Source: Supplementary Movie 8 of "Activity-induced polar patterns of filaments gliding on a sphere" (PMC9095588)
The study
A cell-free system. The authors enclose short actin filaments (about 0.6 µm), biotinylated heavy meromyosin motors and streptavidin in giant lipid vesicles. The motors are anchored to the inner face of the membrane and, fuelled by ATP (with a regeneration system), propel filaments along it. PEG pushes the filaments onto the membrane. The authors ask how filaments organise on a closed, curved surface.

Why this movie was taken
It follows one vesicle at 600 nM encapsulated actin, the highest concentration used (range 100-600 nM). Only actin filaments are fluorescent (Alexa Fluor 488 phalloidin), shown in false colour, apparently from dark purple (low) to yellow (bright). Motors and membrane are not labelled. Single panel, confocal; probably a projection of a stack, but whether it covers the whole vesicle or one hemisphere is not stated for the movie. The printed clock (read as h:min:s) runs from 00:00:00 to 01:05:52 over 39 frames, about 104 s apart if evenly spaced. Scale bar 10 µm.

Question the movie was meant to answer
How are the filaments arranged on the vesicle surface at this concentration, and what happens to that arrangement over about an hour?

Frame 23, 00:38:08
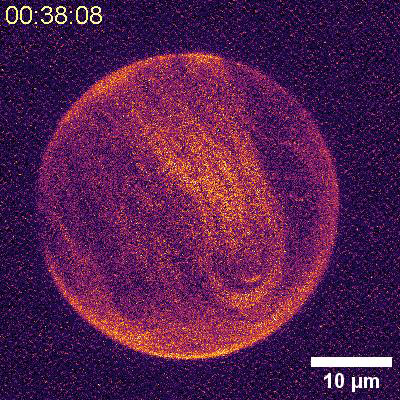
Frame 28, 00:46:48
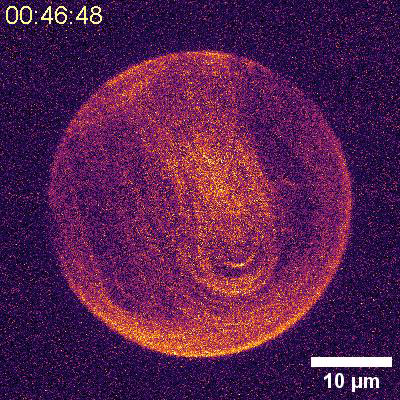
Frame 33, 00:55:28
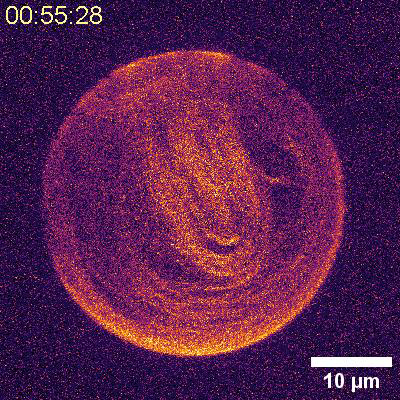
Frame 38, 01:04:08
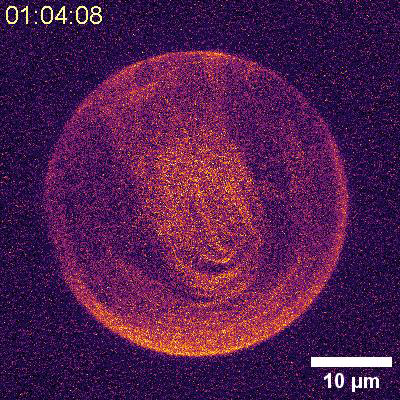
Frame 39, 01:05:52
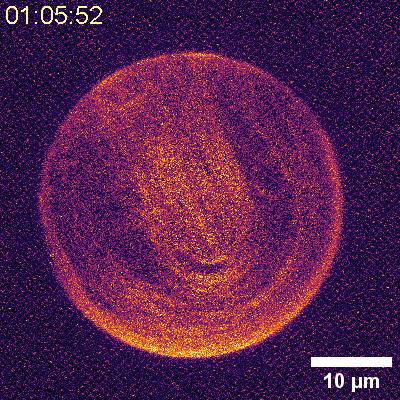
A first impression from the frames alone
A half-turn defect creeps toward its open arms, then reverses toward its bend. The U opens toward the upper pole and its bend faces the lower pole. After correction for vesicle drift, the inner arc moves about 4 µm toward the vesicle middle until about 00:53:44, which is the direction of its arms. It then moves about 2.5-3 µm back toward its bend by 01:00:40. In active nematic theory a +1/2 defect drives itself along its own axis, with a sign set by whether the active stress is contractile or extensile. A reversal along that axis within one vesicle is therefore unexpected for a steadily driven defect. Two opposed loads exchanging dominance (stream against stream, or motor pull against elastic back-pressure in a jam) could cause it. Passive rotation is a rival, but the nearby streak moves less than 1 µm during the advance, which argues against rotation as the main cause.

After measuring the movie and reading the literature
Defect reversal may be whole-pattern motion
On one vesicle, a U-shaped turn of actin filaments moves about 4 µm one way and about 4 µm back in 14 minutes, and nearby filament structures move the same way at the same time, so a tilt of the vesicle or a slide of its actin coat is more likely than the defect reversing its own drive, though neither is proven.

In this cell-free system, myosin fragments on the inner membrane push short actin filaments along a closed sphere. At 600 nM actin the layer jams and carries four half-turn (+1/2) defects. The first reader saw one creep toward its open arms and return toward its bend, and proposed that opposed active or elastic loads exchanged dominance.

What cannot be tested here comes first: there are no membrane markers, only one hemisphere is shown, filament polarity is unknown and there is no ATP-depleted control. This is one event in one vesicle.

The motion is real in the images. After fitting the vesicle outline in every frame, the inner arc climbs from 25.2 to 14.0 degrees below the centre between 46.8 and 53.7 min and is back at 25.2 by 60.7 min: 3.86 µm out, 3.90 µm back, with sub-pixel tracking error. Drift and outline error are far too small along this direction.

That the defect moved through its surroundings is not shown. The streak used by the first reader as a fixed reference moves in the arc's direction in 4 of 4 steps: about 4.5 degrees up, then 6.8 down, against 10.3 and 11.5 for the arc. Loops around the defect move with it, and its gap to the outer loop stays about constant. A rigid rotation fitted to four landmarks without the arc predicts the arc's vertical motion to within 1.7 degrees in 4 of 4 steps. A tilt of the vesicle is the simplest cause; a sliding and recoiling actin sheet is the alternative.

Several measurements go against this. Two of the four landmarks overlap the arc patch, and the lower-left one is loosely constrained during the return. With the whole U excluded, the rest of the surface follows the arc in the return (-9 against -11 degrees) but not in the two advance steps. Fits to all pixels outside the arc box miss it in three of seven intervals. The streak lags the fitted rotation by 3-4 degrees each way. The paper's mean pair angle dips and recovers near this time (Fig. 5e), which a rigid rotation would not cause. The shared-motion reading is therefore stronger for the return (0.75) than for the advance (0.55).

The paper tracked this same defect. Its plotted speed rises to about 9 nm/s and falls (Fig. 5d), but speed has no sign, and the text calls the defects almost motionless. A reviewer asked whether defects move forward or backward relative to the background; the reply did not say. The nearest theory (PMC5121334) has periodic oscillation of four defects on extensile nematic shells, a different behaviour.

Verdict: a real back-and-forth, more likely a moving frame of reference than a reversed defect drive, with the advance still open.

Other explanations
(1) The defect moves relative to its surroundings in both directions because opposed loads exchange dominance: 0.15. For: streak lags the fit by about 3-4 deg (1-1.3 µm) each way; a check's advance fits; Fig. 5d-e. Against: same-sign motion of nearby loops, constant gap to the outer loop, streak joins the return. (2) Mixed: defect and its loops advance relative to the rest, then the return is mostly a shared rotation: 0.15. For: a check favours shared motion in the return only. Against: a check fits the advance equally well. (3) Vesicle drift within each stack as main cause: 0.07; centre y is steady, x jitter is not. (4) Focus or stack-range change: 0.03; it does not move features in xy and the radius is constant.

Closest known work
PMC9095588 (source, opened): same defect tracked and speed plotted; no direction or reversal in the passages read. PMC5121334 (opened at passages, nearest other paper): theory of active nematic shells whose four +1/2 defects oscillate between tetrahedral and planar arrangements with oscillating speeds; same defect number and geometry, but extensile, nematic and periodic; here one excursion in a jammed polar layer. PMC9894751 (opened at one passage): actin nematic defects steering microtubules; nothing on reversal there. PMC9929493, PMC8791053, PMC5507919 (abstracts only): activity gradients, friction, and periodic defect modes. What is left as new is only the measured signed back-and-forth of this one defect, and it may be a tilt.

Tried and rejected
All-pixel rigid fits outside the arc box: weak correlations; agree with the arc in 28-32, 32-34 and, in y, 34-36, but not in 28-30, 30-32 or 32-36. Regional profiles: return shared, advance not, curves flat outside the arc. Local patches were then used; top, left and upper-left seam patches were left out (r mostly about 0.3, signs inconsistent), and so was the right rim (-3.4, -12.6, +1.1, +12.6 deg, same sign as the arc in 4 of 4 but loosely constrained). This choice of patches favours the shared-motion reading. A fixed-line kymograph was too coarse. Colour-map inversion fitted poorly, so summed RGB was used except for the circle fit. Streak tracking fails after frame 37.

